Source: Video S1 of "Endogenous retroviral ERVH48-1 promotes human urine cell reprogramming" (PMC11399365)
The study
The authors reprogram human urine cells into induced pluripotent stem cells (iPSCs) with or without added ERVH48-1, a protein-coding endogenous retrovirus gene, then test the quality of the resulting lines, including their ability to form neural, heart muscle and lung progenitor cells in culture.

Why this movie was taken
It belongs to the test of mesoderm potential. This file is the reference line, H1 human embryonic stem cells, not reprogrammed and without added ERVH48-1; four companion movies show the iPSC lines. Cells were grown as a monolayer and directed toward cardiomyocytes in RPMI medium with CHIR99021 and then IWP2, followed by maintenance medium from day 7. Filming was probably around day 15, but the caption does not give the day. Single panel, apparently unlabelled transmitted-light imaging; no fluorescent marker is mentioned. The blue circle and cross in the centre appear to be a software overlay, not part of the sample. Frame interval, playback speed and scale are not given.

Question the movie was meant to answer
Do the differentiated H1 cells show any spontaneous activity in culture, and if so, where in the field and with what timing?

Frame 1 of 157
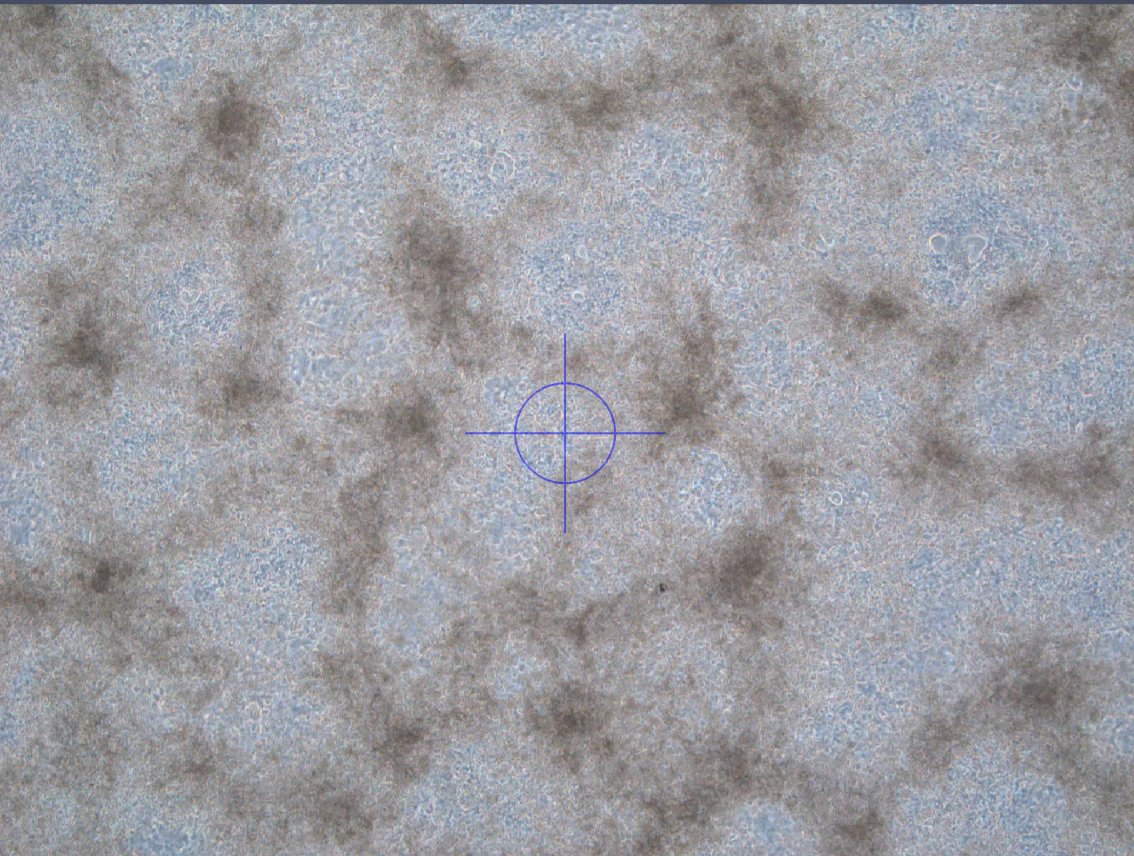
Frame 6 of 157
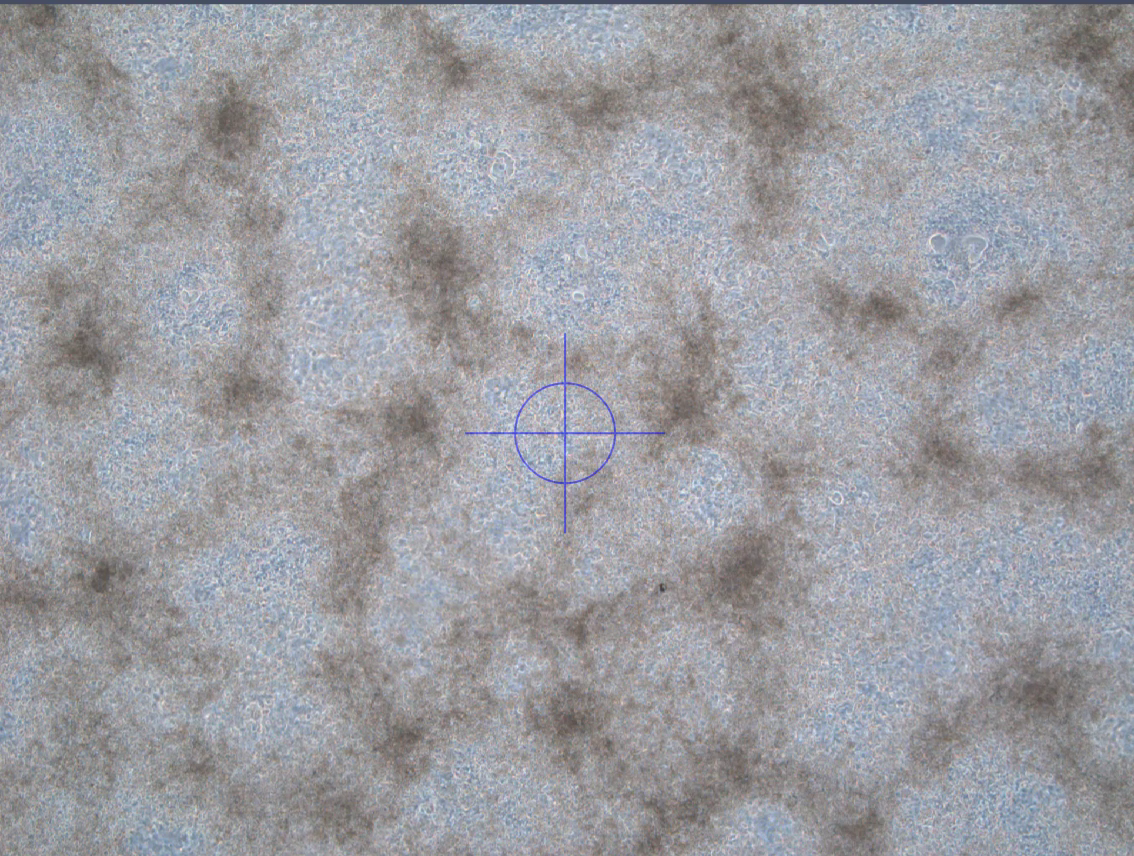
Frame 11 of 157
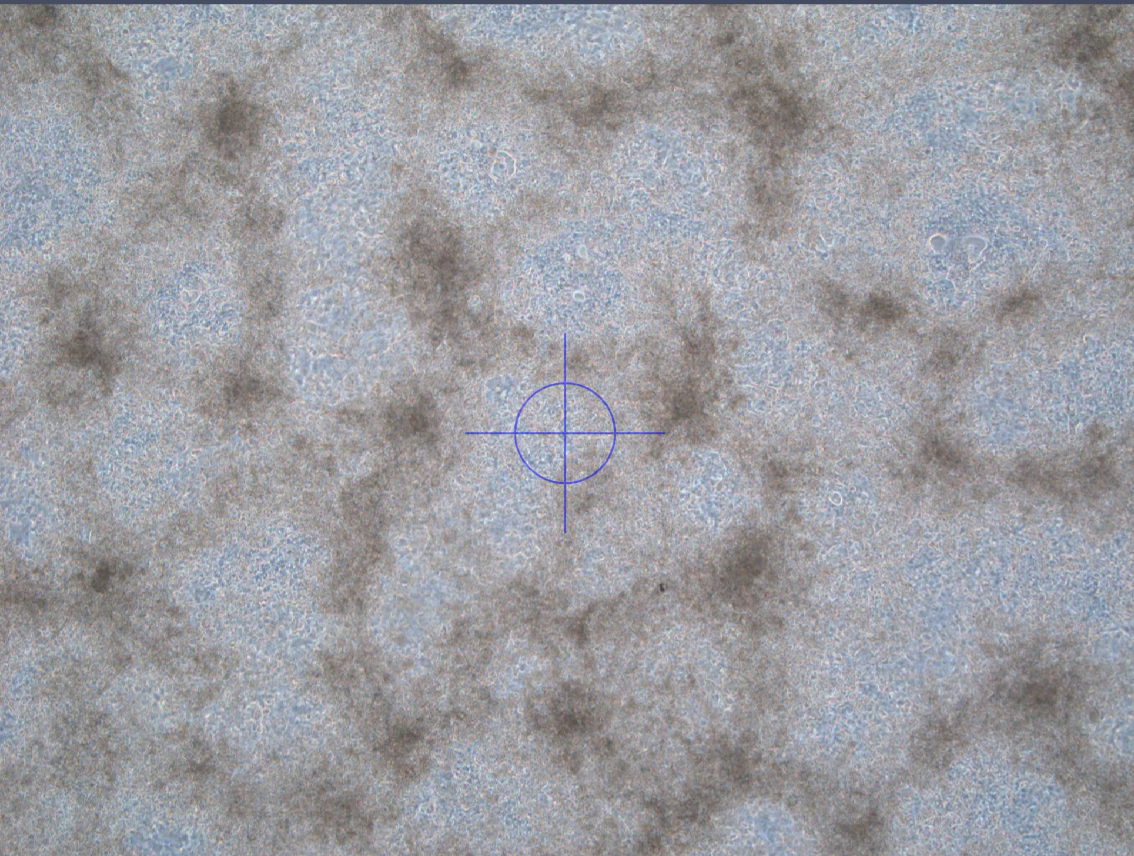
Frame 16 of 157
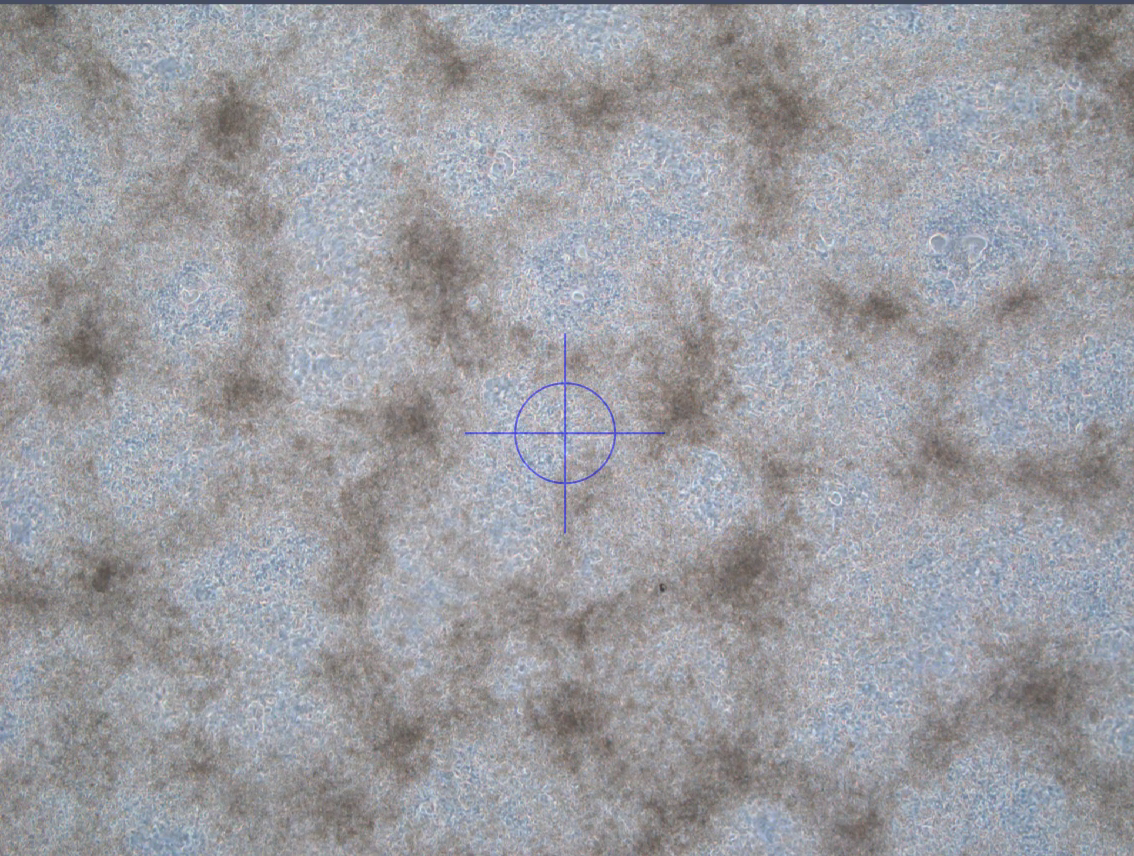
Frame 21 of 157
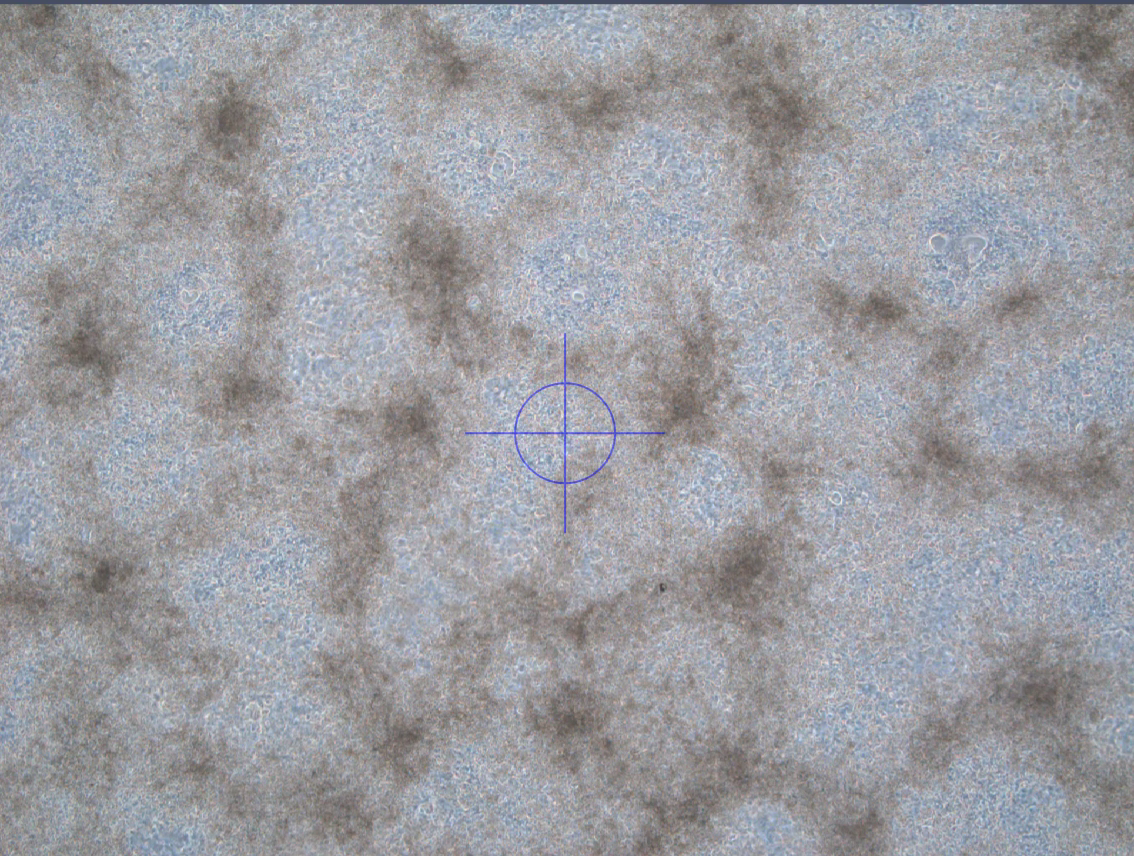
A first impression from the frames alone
Contraction wavelength is close to the field size, so slow conduction is possible. Notes tracked across the frames give about 19 frames for a corner-to-corner crossing and about 20.5 frames between beats. Successive fronts are therefore only about 1.1 corner-to-corner distances apart, or about 1.3 field widths, and this ratio needs no time calibration. Conduction speed, beat rate and field size together set the ratio. Known physiology links sparse or poorly placed gap junctions and low sodium current to slow conduction in immature cardiomyocytes. Slow conduction here is an inference, because scale and frame interval are missing. A line called differentiated because it beats could still be electrically immature, and this ratio would help grade it.

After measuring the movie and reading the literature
Beat wave nearly spans the whole picture
In one movie of a reference stem-cell heart sheet, each beat sweeps from upper right to lower left and needs almost a whole beat interval to cross the picture, which suggests that the beat spreads slowly, but speed and cause were not measured.

Limits first: true speed, voltage and cause could not be tested, because the movie has no scale or frame interval, and an automated beat-by-beat timing failed through a coding error.

What is seen: in this H1 field each contraction enters at the upper right and sweeps to the lower left as one smooth front. In 7 of 7 beats visible at both of two distant sites the order is the same, with a lag of about 14-15.5 frames read by eye. The rhythm is 20.6 frames. A plane-wave fit (coherence 0.95) gives 1605 px between fronts, 1.13 diagonals or 1.42 widths; local gradients give 1706 px; sign-free speed lags give about 1530 px. A front takes about 18 frames from corner to corner. The first reader's diagonal ratio is right; the width ratio of 1.3 is slightly low. Duplicate and skipped frames blur single timings, not the ratio. Scattered tiles at upper right disagree, and the lag search wraps there.

Is conduction slow? The ratio alone does not say. Scale bars in similar images suggest a field about 2 mm wide, at most about 6 mm (inference), hence a wavelength near 3 mm, at most 8 mm. Any beat period of 0.3-2 s then gives 1-12 mm/s, and about 27 mm/s at the extreme. Published hESC sheets run at about 35 mm/s on day 18, rising with age, and 54 mm/s when beating spontaneously, with about 10 mm/s near rotor cores. Slow spread is probable (0.7), but it may be ordinary for a sheet this young, and the extreme estimate lies close to published values. Sparse gap junctions and low sodium current are known general causes without evidence here. TNNT2-negative cells (about 40%, read from the bar in Fig 5d) or cooling on the stage would serve as well. Re-entry outside the view is possible; no core is seen.

The pattern is clear in 1 of 5 movies. Three iPSC movies fit no plane wave; UiPSC-L shows an uncertain vertical gradient with irregular beating. The proposed comparison of lines therefore does not work on these files, and one movie per line supports no claim about lines.

The paper passages read say only that spontaneous contractions were seen; Fig 5 and the supplement plot nothing about timing or propagation. Slow conduction in immature stem-cell heart sheets is known, PMC5509676 being the nearest paper opened. What is new is one uncalibrated ratio. The original frame interval and pixel size would settle the speed; a map of the whole well would settle re-entry.

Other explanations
1) Off-screen re-entry. For: regular rhythm; a millimetre wavelength would let a circuit fit in a six-well dish; rotor sheets conduct more slowly. Against: 0 cores seen, and one-way fronts fit a distant focal pacemaker equally. Probability 0.15, overlapping with slow conduction. 2) Phase gradient among weakly coupled, separately beating patches. For: not excluded without pacing or block. Against: same order and similar lag in 7 of 7 beats, smooth gradient across clumps and thin areas. 0.1. 3) Larger field with ordinary speed. Against: 35-54 mm/s at an assumed 0.7 s period needs a wavelength of 25-38 mm, so a field 17-27 mm wide, hard to reconcile with the fine cell-like texture of frame 1. For: scale is not stated. 0.07. 4) Mechanical drag or passive recoil. Against: displacement phase and sign-free speed lags agree, and drag should not delay whole waveforms by most of a cycle. Not tested by strain analysis. 0.05. 5) Capture artefact. Against: duplicates and skips act on the whole frame at once and cannot make a spatial lag of most of a beat. Below 0.02.

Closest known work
NEAREST: PMC5509676 (opened at passages): hESC atrial-like sheets, voltage mapped; focal fronts at 78 bpm and 54 mm/s, rotors 312 ms and 30 mm/s, 9.6 mm/s near core. Same: slow fronts in hESC heart sheets, attributed mainly to sodium-channel inactivation. Differs: calibrated, replated older atrial cells; by my arithmetic wavelength about 42 mm spontaneous, 9 mm in rotors, against an inferred 3-8 mm here. PMC5339708 (opened at passages): hESC monolayer on electrodes, about 35 mm/s at day 18 to 120 mm/s at day 28. Same: slow conduction that rises with age. Differs: calibrated, later days. PMC7210299 (opened in part): front shape and speed in iPSC-CM sheets during differentiation; paced. PMC10850789 (opened at passages): self-started travelling waves in ring-shaped iPSC-CM tissue, 220 bpm. PMC9299844 (opened at passages): multiphasic contraction on rigid plastic. PMC10487143 (opened at passages): optical-mapping review. PMC7511828, PMC9031673: abstracts only. LEFT AS NEW: only the wavelength-to-field ratio in this one uncalibrated movie.

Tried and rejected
Ranking the five lines by wavelength: dropped, because the fit fails or is uninterpretable in 4 of 4 iPSC movies. Absolute speed from an assumed playback rate: dropped; only a range over plausible periods is given. Search for a re-entry core: none in the phase map. Automated per-beat and window-by-window timing: failed through an indexing error and could not be rerun within the call limit. A check returned no output and was replaced by a check.

